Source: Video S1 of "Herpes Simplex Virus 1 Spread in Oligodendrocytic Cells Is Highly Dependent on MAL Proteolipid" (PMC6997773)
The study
The authors use a human oligodendroglioma cell line (HOG) to ask whether MAL, a myelin and lymphocyte membrane protein, has any part in the HSV-1 cycle, using live imaging, immunofluorescence, electron microscopy and MAL knockdown.

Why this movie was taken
It follows infection in live HOG cells stably expressing exogenous MAL tagged with the red fluorescent protein diHcRed (red). Cells were infected with HSV-1 K26GFP, in which GFP is fused to the capsid protein VP26 (green), at a multiplicity of infection of 1. Grey is the transmitted-light (DIC) image, overlaid with both colours in a single panel. Confocal, 63x objective; the methods describe videos as merged z projections. Frames were acquired every 15 min; the matching figure says recording began about 6 h after infection. No clock or scale bar is visible in the frames supplied. The match to Video S1 rests on file order and is not stated in the caption.

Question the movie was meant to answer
Where are the viral GFP and MAL-diHcRed signals in infected cells over time, and how are they placed relative to each other?

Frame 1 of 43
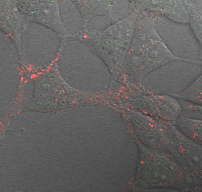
These HOG cells, human oligodendroglioma cells with flat bodies and tapering processes that touch their neighbours, still look healthy and attached. They carry MAL-diHcRed, a tagged four-span membrane protein that in other cells associates with cholesterol-rich membranes and cycles between the Golgi, endosomes and plasma membrane. Here MAL sits in discrete puncta, some around the nucleus, with the densest clusters in processes and where cells meet, so these cells probably hold much of it in vesicles sent toward their extensions. Expression differs between cells.

HSV-1 normally delivers its capsid to the nuclear pore, replicates its DNA in the nucleus and makes most VP26 late. New capsids assemble there, exit through the nuclear envelope, and acquire their final envelope from trans-Golgi or endosomal membranes before release. VP26-GFP therefore reports capsid protein production first and, later, where particles gather. The experiment asks whether those particles meet MAL-bearing membranes.

At about 6 h after infection, no nucleus has clearly filled with VP26-GFP. A few isolated puncta on or in some cells could be input virus, though one time point cannot show this, and the faint cytoplasmic haze is near background. At this multiplicity, roughly a third of cells should have escaped the inoculum, so infection should emerge unevenly.

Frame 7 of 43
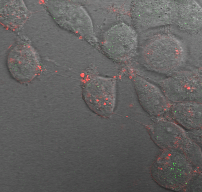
Over about 90 minutes these HOG cells lose their spread, process-bearing form. Tapering extensions shorten, bodies round up, and a MAL-rich contact between two cells stretches into a beaded bridge, then parts. MAL ends up clustered at the facing edges of both cells, with a thin strand and a few deposits between, so its membranes are probably drawn back with the retracting processes while adhesive remnants stay behind. HSV-1 is known to disturb actin and adhesion early, which could explain this, but cells with little VP26 signal round too. They may be infected and not yet making much late protein, or stressed by imaging; an uninfected control would be needed.

Capsid protein is already appearing as some cells detach. The central cell gathers fine VP26 specks in what is probably its nucleus within about 30 minutes, and shows one bright focus at about 7 h that has faded 30 minutes later; the cell to its left has fainter specks. By 7.5 h the signal is clearest in a rounded cell at the border of the group, where sparse specks have become a central cluster. These are probably capsid assembly foci, though nuclear boundaries are indistinct. MAL in the border cell lies mostly beside the cluster, so the two signals remain largely separate.

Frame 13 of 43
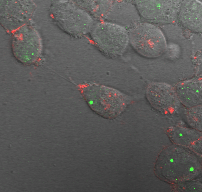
By about 9 h after infection more HOG cells have entered the late phase: VP26-GFP, sparse or absent in most of them 90 minutes ago, now marks many. At about 8.25 h the central cell, its right-hand neighbour and the border cell each show one larger focus. The neighbour then loses its signal, while the border cell ends with two. Capsid assembly sites in the nucleus are one explanation, but closely related GFP tags on VP26 also form large nuclear aggregates that often lack capsids (PMC3432071), so a big focus need not mean many capsids. Foci also dim or vanish between time points, perhaps from focus, so brightness is not a steady measure of output.

In the central cell, the VP26 focus lies in a faintly labelled area, probably the nucleus, while MAL vesicles occupy the opposite side. The signals remain mostly separate, as expected if few capsids have reached the cytoplasm.

Rounding continues: the three-cell junction parts, leaving a thin strand with little MAL, whereas MAL sharpens along surviving contacts. The right-hand rounded cell of the upper pair, which has almost no VP26, abruptly loses its ruffled rim and shrinks to a smaller, smooth outline within 15 minutes, so contraction can occur with little capsid protein made. It gathers MAL centrally, perhaps in recycling endosomes or Golgi.

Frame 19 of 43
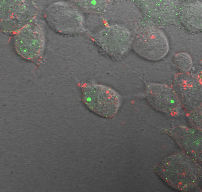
The infection is probably moving from nuclear capsid assembly toward export. The central cell's large VP26 focus fades for two time points and returns, and the cell now also carries small VP26 puncta near its edge; the rounded cell at the far left is peppered with them. These fit capsids or particles in the cytoplasm or at the surface, though some could be nuclear, or virus from neighbours. The large foci of the border cell and the cell above it come and go, so their absence now does not prove they dispersed.

The central cell's right-hand neighbour, which had lost its earlier focus, regains one within 15 minutes and now holds it. MAL nearby forms rings, membrane-bounded vacuoles with MAL in the wall, probably swollen endosomes; the adjacent cell forms similar ones. The VP26 focus lies beside these rings, not inside them.

A cell at the top edge gains the largest focus so far within 15 minutes and keeps it. The first convincing overlap is in the short process between that cell and the upper rounded cell below it, where a few spots carry both MAL and VP26 over the last two time points. Particles may be travelling with MAL membranes there, but a projection cannot exclude stacking.

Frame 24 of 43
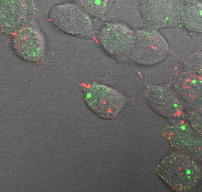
By nearly 12 h after infection, virus is probably reaching the periphery of the cells at the right. The two lower cells and the upper one with MAL vacuoles regain large VP26 foci within the same 15 minutes and mostly keep them. All three had shown foci earlier, so this joint return looks more like a shared change of focal plane than three cells starting capsid assembly together.

In the lower pair, VP26 puncta increasingly line the cell margin. At the blunt tip of the upper one, VP26 and MAL mingle over several time points, with a few spots coinciding. Enveloping or exported particles may share MAL-bearing membranes there, although virus attached outside or stacked in projection would look similar. The large foci still sit apart from the MAL vacuoles.

The overlap I noted in the upper process faded within about 30 minutes, so it was transient. The right-hand cell of the upper pair has almost no VP26 inside, yet puncta now collect where it touches a VP26-labelled cell above. They are probably particles released at that contact, a possible route of spread, although this cell's own first particles cannot be excluded. MAL again marks a swelling in a thin process below, beside faint VP26, perhaps as moving vesicles.

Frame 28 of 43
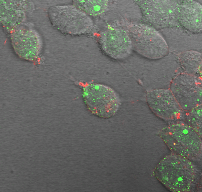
Across the group, virus is probably leaving the nuclei in greater numbers and gathering at cell edges. Fine VP26 puncta become denser in the central cell, including beside the MAL-rich base of its process, and they keep lining the lower pair's margins. At the top of the right-hand cell of the upper pair, the puncta at its contact with the labelled neighbour grow into a dense patch within its outline, then thin again. The rest of that cell stays nearly free of VP26, so the patch is more easily explained by virus from the neighbour on or under its surface than by its own output.

VP26 and MAL now meet repeatedly at contacts. They mingle again in the upper process at two separate time points, and over the last two along a junction at the far right. In the upper cell of the lower pair, both crowd the pointed tip, which is much dimmer 15 minutes later, while one overlapping spot appears inside. Particles may share MAL membranes at these sites, although stacking in projection remains possible.

The vacuolated cell's internal MAL thins while its border stays labelled, perhaps by traffic to the surface or a focus shift, and its large VP26 focus vanishes within 15 minutes. MAL in the thin process's swelling also faded and only weakly returned, so directed transport is unproven.

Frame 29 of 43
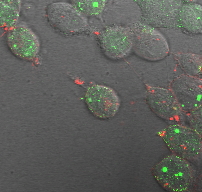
The infected cells probably keep delivering particles to their margins, where some meet MAL membranes. At the pointed tip of the upper cell in the lower pair, MAL and VP26 reappear together, several spots coinciding, after being dim 15 minutes ago. This site has therefore hosted both signals repeatedly, which fits recurrent traffic or retention, though a focus change could also hide and restore it. Overlap is partial: most VP26 puncta along that cell's margin lack a bright MAL cluster, and its large focus stays separate, as expected for nuclear assembly.

The vacuolated cell shows a large VP26 focus again, so its disappearance in my last note was more likely movement or focus than dispersal. The lowest cell now shows several large foci instead of one.

The central cell's MAL cluster now sits farther out along its process, probably as the body pulls away. In the thin process nearby, the MAL swelling is gone while MAL marks the neighbour's tip, perhaps drawn back into it.

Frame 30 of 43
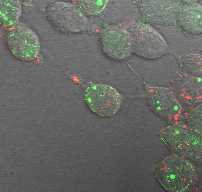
The virus probably still occupies both nuclei and cell margins, but much of this interval's change looks like rearrangement or a focus shift rather than new output. The central cell's right-hand neighbour, without large VP26 foci 15 minutes ago, now has three; it showed one earlier, so this need not be first onset. Meanwhile the vacuolated cell loses its lower foci as a chain of MAL deposits appears there, and the lowest cell goes from several foci to one while gaining a MAL cluster. Such abrupt opposite changes in neighbours argue for different planes or moving cells.

VP26 still lines the free edge of the lower pair's upper cell, with little bright MAL, which fits particles at the surface. The overlap at its tip is lost again, so retention there now seems less likely. Deeper inside, small MAL vesicles again lie beside VP26, with one spot coinciding, possibly particles meeting enveloping membranes. MAL also bridges the contact above, without matching VP26.

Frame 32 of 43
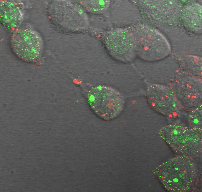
Virus is probably still being delivered to the cell surface, or held there, in the lower pair. By nearly 14 h after infection, VP26 puncta outline more of the upper cell's margin, where a short row marked the free edge 30 minutes ago, and they line the lowest cell's edge. Faint MAL follows the same contours, mostly beside the puncta, which fits particles on or under a plasma membrane that contains MAL but does not show that they share vesicles.

The central cell's main VP26 focus enlarges within 15 minutes and holds, and a cell at the far right gains a large one, probably nuclear assembly. The right-hand neighbour's three foci vanish just as fast, and only smaller spots follow, so they were no reliable sign of output. Its MAL spot now touches a VP26 punctum, a possible but unrepeated encounter.

The MAL bridge below that neighbour has broken, leaving two clumps at its edge without matching VP26, perhaps membrane retained as the contact loosens.

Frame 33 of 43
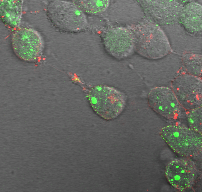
By about 14 h after infection, the lowest cell abruptly contracts: within 15 minutes it loses its pointed tip, rounds up and shrinks in outline, with pale rounded bulges beside it that are probably membrane blebs. This fits late cytopathic change, with loss of adhesion and cortical tension squeezing the cell, though death is not shown. VP26 puncta still ring its margin, and several large foci lie in a dark interior area, probably the nucleus. Rounding may simply have brought more of them into view.

At the central cell's process, VP26 now coincides with part of the MAL cluster, which had almost none 15 minutes ago. Particles may have entered the process and met MAL membranes there, but stacking remains possible and one time point is not retention.

The right-hand neighbour shows two large foci again, so their earlier loss was probably movement or focus; its MAL–VP26 contact is gone. MAL clumps below it now reach toward the lower pair, so the broken bridge may be partly an effect of focal plane.

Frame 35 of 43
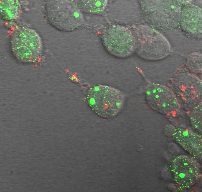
The contraction that struck the lowest cell now reaches the upper cell of the lower pair. Its pointed tip frays within 15 minutes, leaving VP26 puncta on ragged remnants, then pulls back further, with a rounded bulge at the blunt end. These bulges are probably blebs, where plasma membrane lifts from a failing cortex; one has a faint MAL rim but few VP26 puncta, so most particles stay with the cell's own margin. Large VP26 foci persist in both cells. This fits late cytopathic change spreading, though death is unproven.

The retreat widens the gap below the right-hand neighbour, whose MAL clump stays at its edge, so that bridge was probably a real contact.

In the central cell's process, VP26–MAL overlap has now lasted three time points, making retention together more likely, though stacking remains possible. The thin process's swelling, unlabelled 30 minutes ago, holds MAL beside VP26 in two successive time points and shifts toward the right-hand neighbour, through either retraction or transport.

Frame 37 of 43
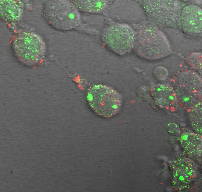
The late collapse now takes the central cell's right-hand neighbour, the third cell in this corner, at about 15 h after infection. One bleb bulges out first; 15 minutes later the cell has shrunk among several, and its thin process is reduced to a remnant. This fits actin cortex failing and adhesion being lost, though death remains unproven. Its VP26 foci fade and then two return, so the assembly sites probably outlast the contraction.

The bleb beside the lower pair's upper cell now carries VP26 puncta around its rim, so my earlier view that particles stay with the cell's margin was too general. They may have entered the bleb or stuck to its surface.

In the central cell's process, VP26–MAL overlap lasts one more time point, then becomes slight as the cluster moves closer to the body, which favours temporary association. The thin process's swelling lost both signals before the process broke, so transport stays unproven. The vacuolated cell's MAL thins as its VP26 focus reappears, perhaps partly from focus.

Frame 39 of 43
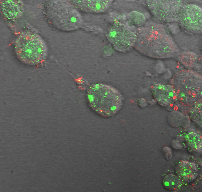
By about 15.5 h after infection the collapse reaches the upper pair: its left-hand cell, still smoothly rounded 15 minutes ago, throws out several blebs, shrinks and now shows a large VP26 focus. Diffuse VP26 fills two of these blebs about as brightly as the cell's own interior, so they probably carry cytosol with unassembled capsid protein. Its partner keeps its shape and gathers MAL internally, mostly apart from VP26.

The lowest cell now has a smooth round body beside it holding two large VP26 foci, while the remaining mass is peppered with smaller puncta. The body appeared within 15 minutes and persists. It could be a nucleus pushed into a bulge as the cortex fails, but a fragment or a neighbouring cell is possible. Other blebs come and go between time points; the VP26-rimmed one vanished within 15 minutes, and a large, nearly unlabelled one has appeared above the lower pair.

The central cell stays unblebbed and keeps its foci. In its process, the overlap of VP26 with the MAL cluster lingers at a low level rather than recovering, which fits most of the shared signal having gone, though stacking remains possible.

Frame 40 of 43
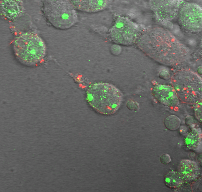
The upper-left cell's blebbing looks dynamic rather than a one-way collapse, as I implied: its large VP26-filled bleb is gone 15 minutes later, while one round bleb remains beside a smoother body that keeps its large VP26 focus. A cortex that still has some contractility could pull blebs back, but the missing bleb may have detached or left the plane. Elsewhere, several irregular bulges have become clean spheres, including those near the lower pair, probably as membrane reseals around cytoplasm.

Its partner lengthens, and its internal MAL cluster spreads into scattered puncta with almost no VP26 overlap. This suggests the MAL compartment is dispersing, perhaps endosomes or Golgi, though a focal change would also scatter it; the cell's small VP26 group vanished too.

The central cell now has MAL beside its lower VP26 focus, touching more than coinciding, and slight overlap persists in its process. The right-hand neighbour stays shrunken with large VP26 foci, while its MAL remains mainly in edge clumps.

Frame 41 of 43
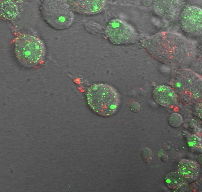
At about 16 h after infection, the upper pair is pulling apart while still tethered. The broad contact seen 15 minutes ago narrows to fine strands, and the MAL-rich partner is drawn to a point toward its neighbour, probably because remaining adhesions hold while both bodies pull away. Two or three VP26 puncta lie at that tip. The partner's MAL stays scattered as many puncta, which makes real dispersal of its compartment more likely than a brief focus change. One spot now coincides with VP26, a single possible encounter.

The upper-left cell's last round bleb is gone, and near the lower pair small bodies with weak VP26 and some MAL now lie free of the cells. At least some blebs have therefore probably detached, so retraction is a weaker explanation than I suggested.

The right-hand neighbour becomes smoother and loses the MAL clumps on its outer edge but keeps the lower ones. The vacuolated cell's large VP26 focus reappears, apart from its MAL vesicles.

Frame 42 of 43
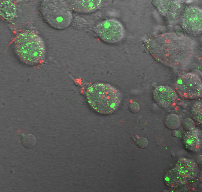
The upper pair has come fully apart, and the collapse now reaches the vacuolated cell. Within 15 minutes the strands joining the pair are lost. The left-hand cell springs into a smooth sphere, keeping its large VP26 focus, and its partner's drawn-out tip blunts. This recoil suggests the tether was under tension. VP26 puncta remain on the partner's former contact edge, more evident than before, along a faintly MAL-labelled membrane. With so little VP26 inside this cell, they may be virus from the neighbour held at the old contact, although its own exported particles are possible. Its single internal overlap is gone, so that encounter was not sustained.

The vacuolated cell shrinks away from the partner and bulges. Its rounded blebs have thin MAL rims, as expected if plasma membrane carrying MAL lifts from the cortex. Its large VP26 focus persists, still apart from MAL.

A round body with weak VP26 and a MAL tag now lies far from any cell, supporting bleb detachment and drift.

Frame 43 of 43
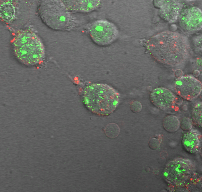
At about 16.5 h after infection, most of the cells that blebbed have settled into compact, smooth bodies, probably weakly attached. The vacuolated cell, bulging 15 minutes ago, is now smooth, with small spheres beside it, so its blebs probably pinched off or resealed. MAL outlines its margin while its large VP26 focus stays apart, as expected if MAL remains in the plasma membrane and the focus is nuclear. A free sphere below the central cell has a thin MAL rim and only faint VP26, whereas spheres near the lower pair hold more diffuse VP26 but few puncta. Shed membrane therefore probably encloses cytosol with some capsid protein, but few particles.

VP26 puncta remain on the partner's former contact edge, making stable attachment there more likely. The central cell's internal MAL spots break into fainter ones, perhaps through dispersal or a focus shift, while VP26 still studs its margin.

Across the movie, large VP26 foci stayed largely separate from MAL. The signals met mainly in processes and at cell edges, partially and often briefly. That fits occasional sharing of membranes during late transport, but overlap in projections cannot prove it.

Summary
HSV-1 builds capsids in the nucleus, then acquires its final envelope from cytoplasmic membranes, while MAL marks vesicles, processes and cell borders. At about 6 h after infection, HOG cells were spread, MAL clustered in processes and contacts, and VP26 was sparse. By 7.5 h cells had rounded and withdrawn processes; some had little VP26, others already had nuclear specks. From about 8.25 h, large VP26 foci appeared, either nuclear assembly sites or aggregates, which closely related GFP tags on VP26 can form, often without capsids (PMC3432071). Foci came and went, sometimes in several cells at once, so focus and movement blur their onset. From about 10.5 h, small VP26 puncta became prominent near cell edges, and by nearly 14 h they outlined several margins, fitting export or attached virus. From about 11 h puncta also collected on one nearly VP26-free cell where it touched a labelled neighbour, a possible spread between cells. From 14 h, several cells contracted and blebbed. By 16.5 h many had become compact, smooth bodies among free membrane spheres; death was not shown. Large VP26 foci persisted in many.

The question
Partly. Large VP26 foci mostly stayed apart from MAL vesicles (frames 13, 24, 39, 43). The signals met chiefly in processes, contacts and margins: briefly in an upper process (frames 18–19, again at 25 and 28), repeatedly at the lower pair's tip (frames 24, 27, 29), and in the central cell's process, where VP26 covered about a fifth to a third of the MAL cluster for 45 minutes (frames 33–36), then little (frames 37–41). Across the field, at most about 8% of MAL-labelled area also carried VP26, and at many time points this was no more than when one signal was displaced by a few pixels. Earlier work on fixed, infected HOG cells also found partial overlap, most prominent in vesicles at process ends (PMC3923881). This fits some particles sharing MAL membranes late in infection. Merged projections at 15-minute spacing cannot separate shared vesicles from stacking, nor show that MAL is needed.

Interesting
1. Cells rounded before strong VP26 signal (frames 1–7), and one contracted abruptly with almost none (frames 10–11). Early viral proteins may loosen adhesion, or imaging may have stressed the cells. The order is clear for VP26-poor cells but not for the central cell, which had VP26 specks while rounding. Image uninfected controls and cells given a viral DNA synthesis inhibitor, with an early-gene reporter.

2. Blebbing did not simply follow VP26 load. The central cell stayed unblebbed, while its right-hand neighbour, with clearly less VP26 before 14 h, blebbed by 15 h (frames 32–43). Infection age, contact or death pathway may matter. I am moderately sure of the pattern in these few cells. Follow many cells with caspase and membrane-integrity dyes, plus caspase or myosin inhibitors.

3. Free spheres had MAL rims and few VP26 puncta, yet several carried diffuse VP26 (frames 40–43), as did some attached blebs (frame 39). Cells may shed cytosol and MAL membrane largely without capsids. I am fairly sure spheres detach, less sure they exclude virus: much smaller microvesicles from infected HOG cells, averaging about 250 nm, can contain virions (PMC5923088). Isolate the spheres for electron microscopy and infectivity assays.

